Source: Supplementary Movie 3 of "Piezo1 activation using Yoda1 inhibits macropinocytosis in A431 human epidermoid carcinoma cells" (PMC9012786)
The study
The authors work with A431 human epidermoid carcinoma cells, which carry high levels of the EGF receptor. They ask how calcium channels, in particular the mechanosensitive channel Piezo1, bear on macropinocytosis (bulk uptake of medium in large vesicles) stimulated by epidermal growth factor (EGF). Yoda1 is a chemical agonist of Piezo1; TRAM-34 is a selective inhibitor of KCa3.1, a calcium-activated potassium channel.

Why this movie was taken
It is one of a set of live recordings of the cell edge under different drug combinations. Here the cells were pretreated with TRAM-34 (10 µM) for 5 min, then given EGF (20 nM) and Yoda1 (1.5 µM) with TRAM-34 still present. Filming began immediately after EGF and Yoda1 were added. Single panel, differential interference contrast (DIC), 60× objective, no fluorescent marker. One frame every 10 s; the printed clock (min:s) runs from 00:00 to 10:00. Scale bar 20 µm.

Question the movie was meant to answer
With KCa3.1 inhibited, what does the cell periphery do after EGF and Yoda1 are added together, when and where?

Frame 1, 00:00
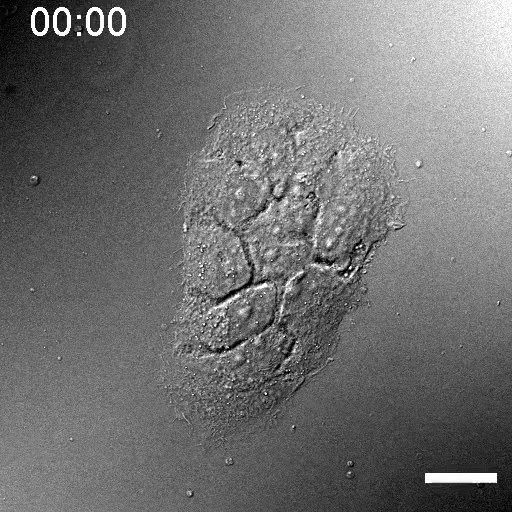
These A431 cells form a cohesive epithelial island of about nine cells, still close to rest because EGF and Yoda1 have only just arrived. Neighbours press together along ridged junctions, nuclei show prominent nucleoli, and the outer cells thin toward a free margin bearing fine spikes, probably filopodia or retraction fibres. DIC detects gradients in optical thickness, so an upright membrane fold or a fluid-filled vacuole should stand out. One short, faint ridge about 4 µm long already stands on the upper-left margin, so a little ruffling is either spontaneous or under way within seconds of EGF. Elsewhere I see no broad peripheral ruffles or clusters of large vacuoles; the small scattered granules are probably ordinary organelles and vesicles.

In A431 cells, EGF normally activates its abundant receptors, and Ras, PI3K and Rac signalling drives branched actin to raise ruffles. Some fold into cups that close around medium as macropinosomes. Yoda1 opens Piezo1, admitting calcium, which can open KCa3.1; potassium then leaves and the membrane hyperpolarises. In other cells, depolarisation strengthens K-Ras clustering at the inner leaflet (PMC8533076), so hyperpolarisation could weaken Ras or Rac signalling, though this link is my conjecture here. TRAM-34 blocks the potassium step while leaving Piezo1 able to admit calcium. The experiment therefore asks whether EGF can still raise ruffles at the free margin when Piezo1 is activated without KCa3.1 output. This margin is the baseline.

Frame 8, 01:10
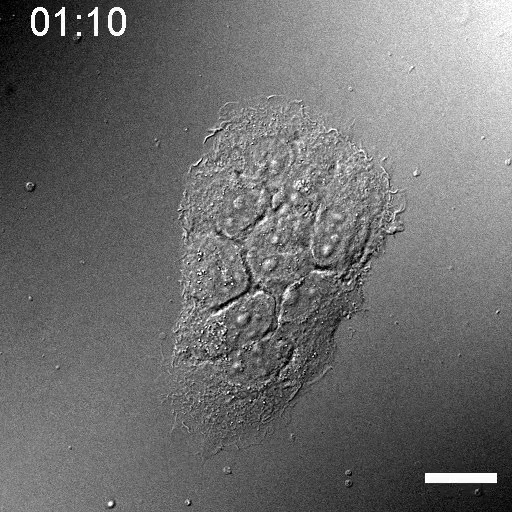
The outer cells have begun to ruffle within about a minute of EGF and Yoda1 arriving, so blocking KCa3.1 leaves a margin that can respond while Piezo1 is being activated. The upper-left ridge leads: it brightens and lengthens within the first 10 s, then slides about 1 µm inward over the next minute. Short curved ridges follow on the right margin by about 00:40 and along the upper right by 01:10, where fine spikes had dominated, while a second ridge rises lower on the left flank. The ridges sit at or just inside the old edge, which has not clearly advanced, so the cells are probably lifting membrane upward rather than spreading. This timing fits EGF receptor signalling through PI3K and Rac to Arp2/3-driven actin, although the movie shows only shape.

The lower margin still bears mainly fine spikes, so the response is uneven. I see no definite closed macropinosomes. Some junctional ridges soften and nuclear outlines sharpen, which could reflect changing cell height, but focus drift could do the same.

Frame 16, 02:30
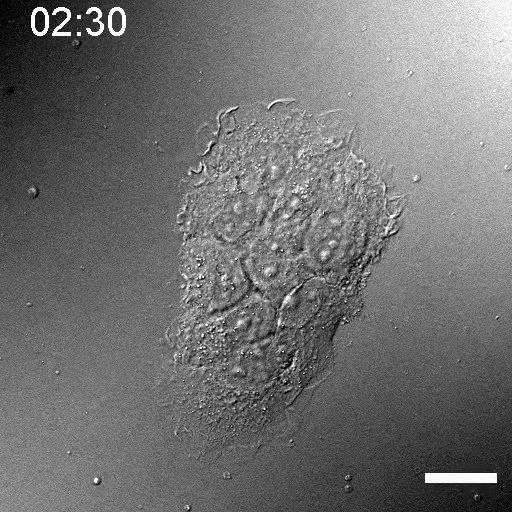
The outer cells now build larger folds and also push thin sheets outward, so the EGF response is strengthening while KCa3.1 is blocked. At the upper left, the short ridges have joined into longer, looped folds, and a tall arc stands at the top. Faint rounded lamellae extend a few micrometres past the old edge at the upper left and upper right, most clearly from about 02:00. This amends my earlier view that the cells mainly lift membrane: they now also spread locally. Rac-driven Arp2/3 branching probably powers both, with folds rising where the sheet detaches or curls back.

The right margin keeps reshaping its folds, and thin curved edges now appear along the lower right and lower left, so the response is reaching the slower side. Some loops resemble open cups, but I cannot show that any has sealed into a macropinosome. Junctional ridges soften further, perhaps from flattening, though focus drift remains possible.

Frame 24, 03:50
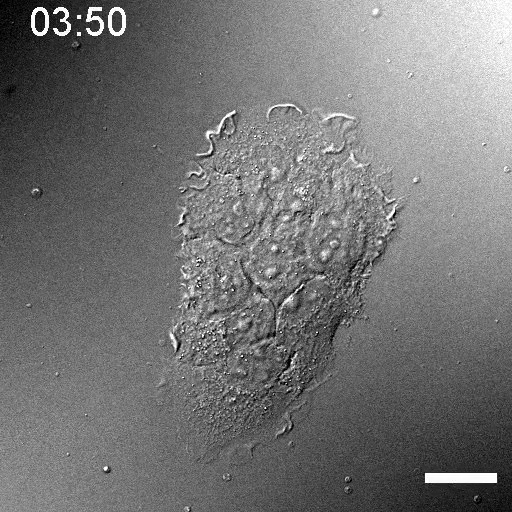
The outer cells are now turning their thin sheets into upright ruffles, so with KCa3.1 blocked the response continues to mature. At the upper right, the faint lamella of 02:30 gains a sharp, scalloped rim from about 03:00, consistent with its edge lifting off the substrate. At the upper left, the flat sheet outside the folds disappears as its edge merges into one thick, wavy ridge, and the arc at the top widens. Continued Arp2/3-driven assembly at the edge, with too little adhesion to hold it down, would probably produce this.

Once upright, these folds begin to creep toward the cell body, by about 1 µm a minute at the top arc and slightly faster at the upper right. In other epithelial cells, ruffles travel centripetally from the leading edge and then fade (PMC11507850); rearward actin flow probably carries these. The slower side joins in too: a stout fold stands at the lower left by about 03:40, and a curled one at the lower right. The loops at the top enclose pockets open to the medium, plausible macropinocytic cups, yet I still see no convincing closure or inward-moving vacuole.

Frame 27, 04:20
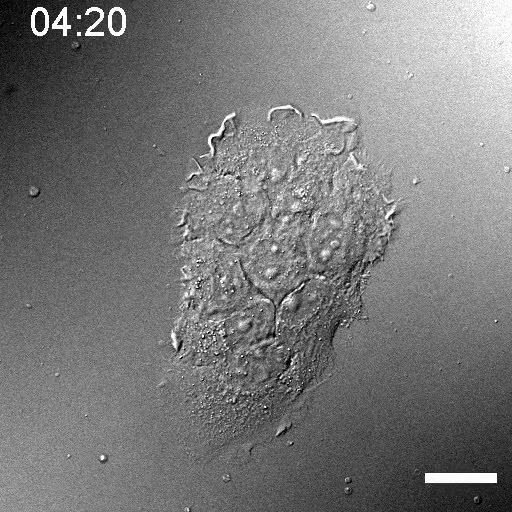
The outer cells are now remodelling ruffles they have already raised, so with KCa3.1 blocked the response is sustained while its folds keep turning over and travelling inward. At the upper right, the fold thickens and lengthens along the edge toward the top arc, nearly closing the gap between them. Actin assembly is probably spreading sideways from an active patch, perhaps through local PI3K–Rac feedback. The same fold moves just over 1 µm toward the cell body in these 30 s, the fastest on the margin, whereas the top arc and upper-left ridge shift by about half a micrometre or less. The fold behind it softens into a faint loop, which could mean that it is settling back onto the cell surface or leaning over to form a cup wall.

At the upper left, the wavy ridge straightens and its lower tail shortens, while the curl below sharpens into peaks. The curled fold at the lower right collapses into a short, compact one, probably as its actin disassembles or it folds over. No clear vacuole appears where the weaker ones subside, so subsiding folds cannot be counted as macropinosome closure.

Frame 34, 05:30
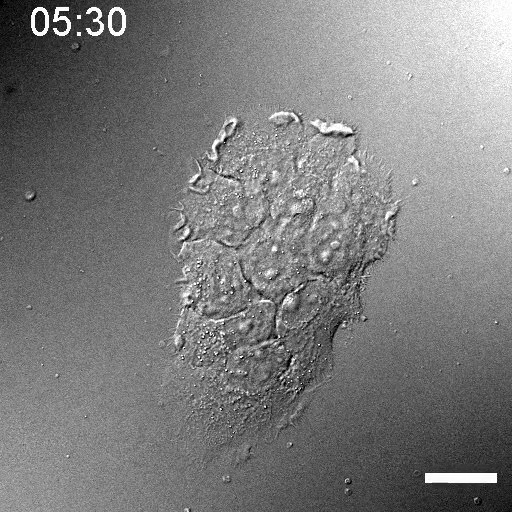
The outer cells are now folding their ruffles back and compacting them, and with KCa3.1 blocked the total amount of ruffle is at or close to its greatest so far. At the upper right, the thin ridge thickens into a dense band by about 05:00, and the top arc narrows from an open hoop to a filled crescent. Both draw back roughly 2 µm, continuing their inward travel and leaving fine spikes outside, probably retraction fibres. Rearward actin flow, actomyosin pulling or reduced edge assembly could cause this. The upper-left ridge becomes a double-walled loop, the shape expected of a cup whose lips are approaching, but a bent-over fold would look similar. The faint loop behind the upper-right fold fades without leaving a clear vacuole, which favours settling over closure.

On the left flank, a fold present since about 02:30 lengthens outward from about 05:00 and a smaller curl joins it below, so this side reaches full height later than the top, while the lower-left fold shrinks. Several left-side junctions sharpen, weakening the idea of steady flattening; focus could contribute.

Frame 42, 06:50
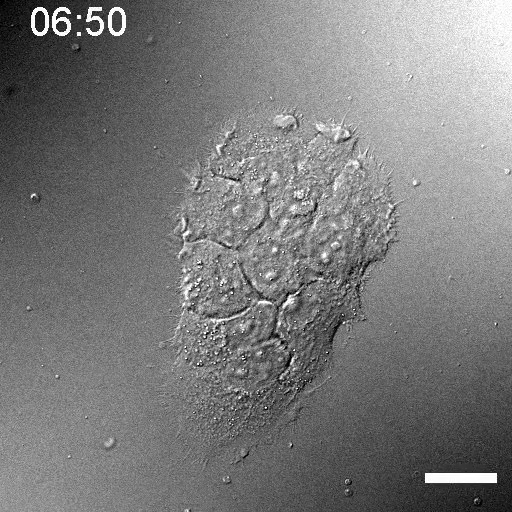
The outer cells are now taking down most of their ruffles, so with KCa3.1 blocked this wave of folding is subsiding around much of the margin about six to seven minutes after EGF and Yoda1. The dense upper-right band first broadens into a pitted patch and stops travelling inward at about 06:00, then breaks into a lower, uneven flap. The upper-left loop holds until about 06:10, then narrows and breaks into short remnants by 06:50. On the left flank, the upper curl shrinks to a small spiky knot while the fold below it thins but still stands; the right fold thins too. Fine spikes again dominate the exposed edge. Actin disassembly is probably outpacing Arp2/3-driven assembly as PI3K–Rac signalling falls locally, though a focus shift toward the substrate could exaggerate both the fading folds and the spikes.

The upper-left loop leaves no clear vacuole, so it now looks more like a bent-over fold than the closing cup I suggested. The top crescent instead rounds into a compact body a few micrometres wide. It is the best candidate for a closing cup, but it remains at the rim and a crumpled ruffle would look similar.

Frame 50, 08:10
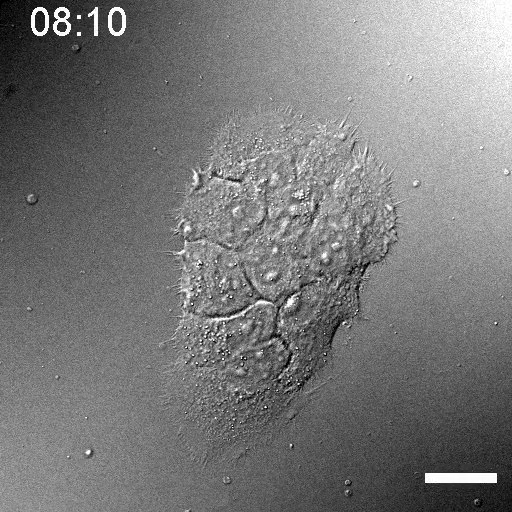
The outer cells have now taken down nearly all their large ruffles, so with KCa3.1 blocked this wave is largely over by about eight minutes. The upper-left remnants vanish first, by about 07:30. The compact body at the top shrinks over the same period and is gone by 08:00, while the upper-right flap dwindles to a small knob among long spikes. The margin there has not clearly drawn back, so the folded membrane is probably settling onto the cell surface as its actin disassembles. In the companion island given EGF alone, large folds still stand at this time, so the wave here ends earlier than that one. Piezo1-driven calcium might shorten it, but one island of each kind cannot separate a drug effect from variation between islands.

The top body leaves no vacuole moving inward, so my best candidate cup now looks more like a crumpled ruffle, although small macropinosomes could hide among the granules. Two knots on the left margin persist, one sharpening, and small folds remain on the right. These sharp survivors argue against focus drift alone and suggest local residual actin activity.

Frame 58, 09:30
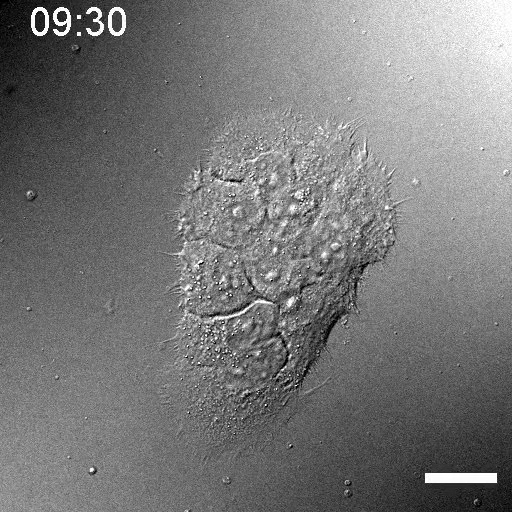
The outer cells have now lost almost all their ruffles, and with KCa3.1 still blocked no second wave starts by nine and a half minutes. The lower of the two left-margin knots first rounds up, showing a ring-like outline about 4 µm across at 08:30–08:50, and a smaller ring of about 2–3 µm appears just inside the right margin at the same time. These are plausible cups closing, but both stay at the rim and break up in place by about 09:20, so neither can be counted as a macropinosome. The upper-left knot flattens into spiky remnants after about 09:00, so local assembly probably ends there too.

The main movement is now contraction of the lower-right margin. From about 08:20 its edge steepens and draws in, by roughly 2 µm at the notch and 4–5 µm where a thin apron had lain below it, gaining streaks parallel to the edge and leaving rows of short spikes outside, probably retraction fibres. Actomyosin tension no longer opposed by edge growth could explain this, and Piezo1-driven calcium entry might add to it, though that is a guess. Several junctions soften while others stay sharp, so cell height may be changing unevenly, with some focus drift possible.

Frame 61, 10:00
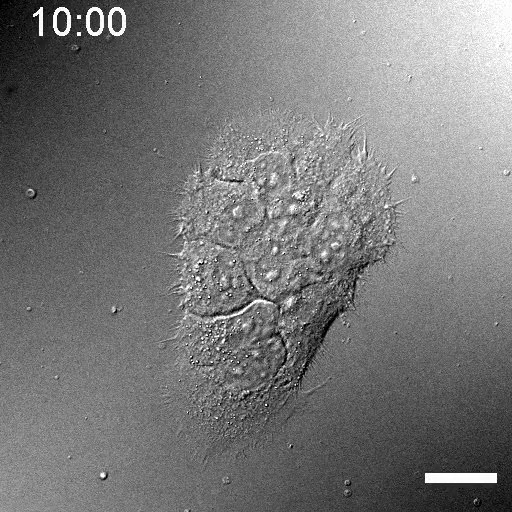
The outer cells end the recording without a new ruffle or lamella, but the lower-right margin is still contracting. Its edge draws in by a further 0.8 µm or so at the notch in these last 30 s, a rate of about 1.5 µm a minute, and pulls the once concave stretch straighter above a fringe of short spikes. Tension there is therefore still winning over adhesion when filming stops, probably through actomyosin, although no marker shows it. Fine spikes line most of the rest of the margin, with longer ones at the upper right, and the last remnants on the left are now only short spikes, so ruffle assembly has stayed low since about eight minutes. Nuclear outlines sharpen in some cells while a furrow over the lowest nucleus softens, probably a slight focus shift.

Overall, with KCa3.1 blocked, EGF plus Yoda1 allows one strong but transient wave of peripheral ruffling, starting within about a minute, largest around four to six minutes with a peak near five and a half, and largely over by eight. The folds travelled several micrometres inward before fading. No vacuole convincingly formed from a fold, so completed macropinocytosis is unproven here. Whether blocking KCa3.1 restores ruffling requires comparison with EGF plus Yoda1 without TRAM-34.

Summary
These A431 cells form a cohesive island whose outer cells face the medium. EGF normally acts through its receptor, PI3K and Rac to drive branched actin that lifts membrane into ruffles, some of which close as macropinosomes. Yoda1 opens Piezo1 to calcium, and TRAM-34 should stop that calcium from opening KCa3.1. DIC shows only shape, so none of this signalling is seen directly.

At 00:00 the margin bears fine spikes and one short ridge, which strengthens within 10 s. More ridges rise by about 00:40, and by 02:30 the outer cells build looped folds and extend local thin lamellae. From about 03:00 the lamellae turn into upright ruffles, which thicken, curl and travel roughly 3–6 µm inward by about 06:00. By 06:50 most are being dismantled, probably as actin disassembly outpaces assembly. By 08:10 only small remnants persist, and no second wave follows. From about 08:20 to the last frame one flank contracts. No fold gives rise to a clear inward-moving vacuole; two ring-like profiles at the rim around 08:40 break up in place.

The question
With KCa3.1 inhibited, EGF plus Yoda1 is followed by one transient wave of ruffling at the free margin. It starts within a minute, is largest around 04:00–06:00, peaks near 05:30 and is mostly over by 08:00. It is strongest at one end of the island and along both flanks beside it, and weaker at the opposite end. The frames at 00:00, 02:30, 05:30 and 08:10 show this clearly.

The movie answers when and where the periphery ruffles, for one island. It answers only partly what follows, because cup closure is never convincing. Alone it cannot show that TRAM-34 rescued ruffling, nor confirm that Piezo1 was activated. In the companion recordings, an island given EGF plus Yoda1 without TRAM-34 raises only small, scattered folds, which fits a rescue here. An island given EGF alone keeps large folds to 10:00, so the rescue may be incomplete in duration. Each is a single island.

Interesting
First, the cells at one end ruffle strongly while those at the other raise only a few small, short-lived folds. Outer cells may differ in receptor level, adhesion or membrane tension. I am sure of the asymmetry here, unsure of its cause. PI3K or Rac biosensors with receptor staining across many islands would test it.

Second, one flank contracts only after the ruffles have gone. It is already concave early on, sharpens by about 01:10 and barely moves from 04:00 to 08:00. From about 08:20 it draws in by 2–3 µm at the notch and 5–6 µm beside it, still moving at 10:00. Local actomyosin contraction, possibly promoted by calcium, could pull it in; the companion island given EGF and the calcium ionophore ionomycin with TRAM-34 draws in around most of its margin and much sooner. I am confident of the shape change, not the mechanism. Myosin and calcium imaging, with ROCK inhibition and omission of Yoda1, would separate these.

Third, spikes are more prominent after ruffling than before. They could be retraction fibres or newly assembled filopodia. Those on the contracting flank appear as its edge withdraws, which favours retraction fibres there. I am moderately sure, since focus affects their visibility. Imaging actin and fascin at the substrate would distinguish them.

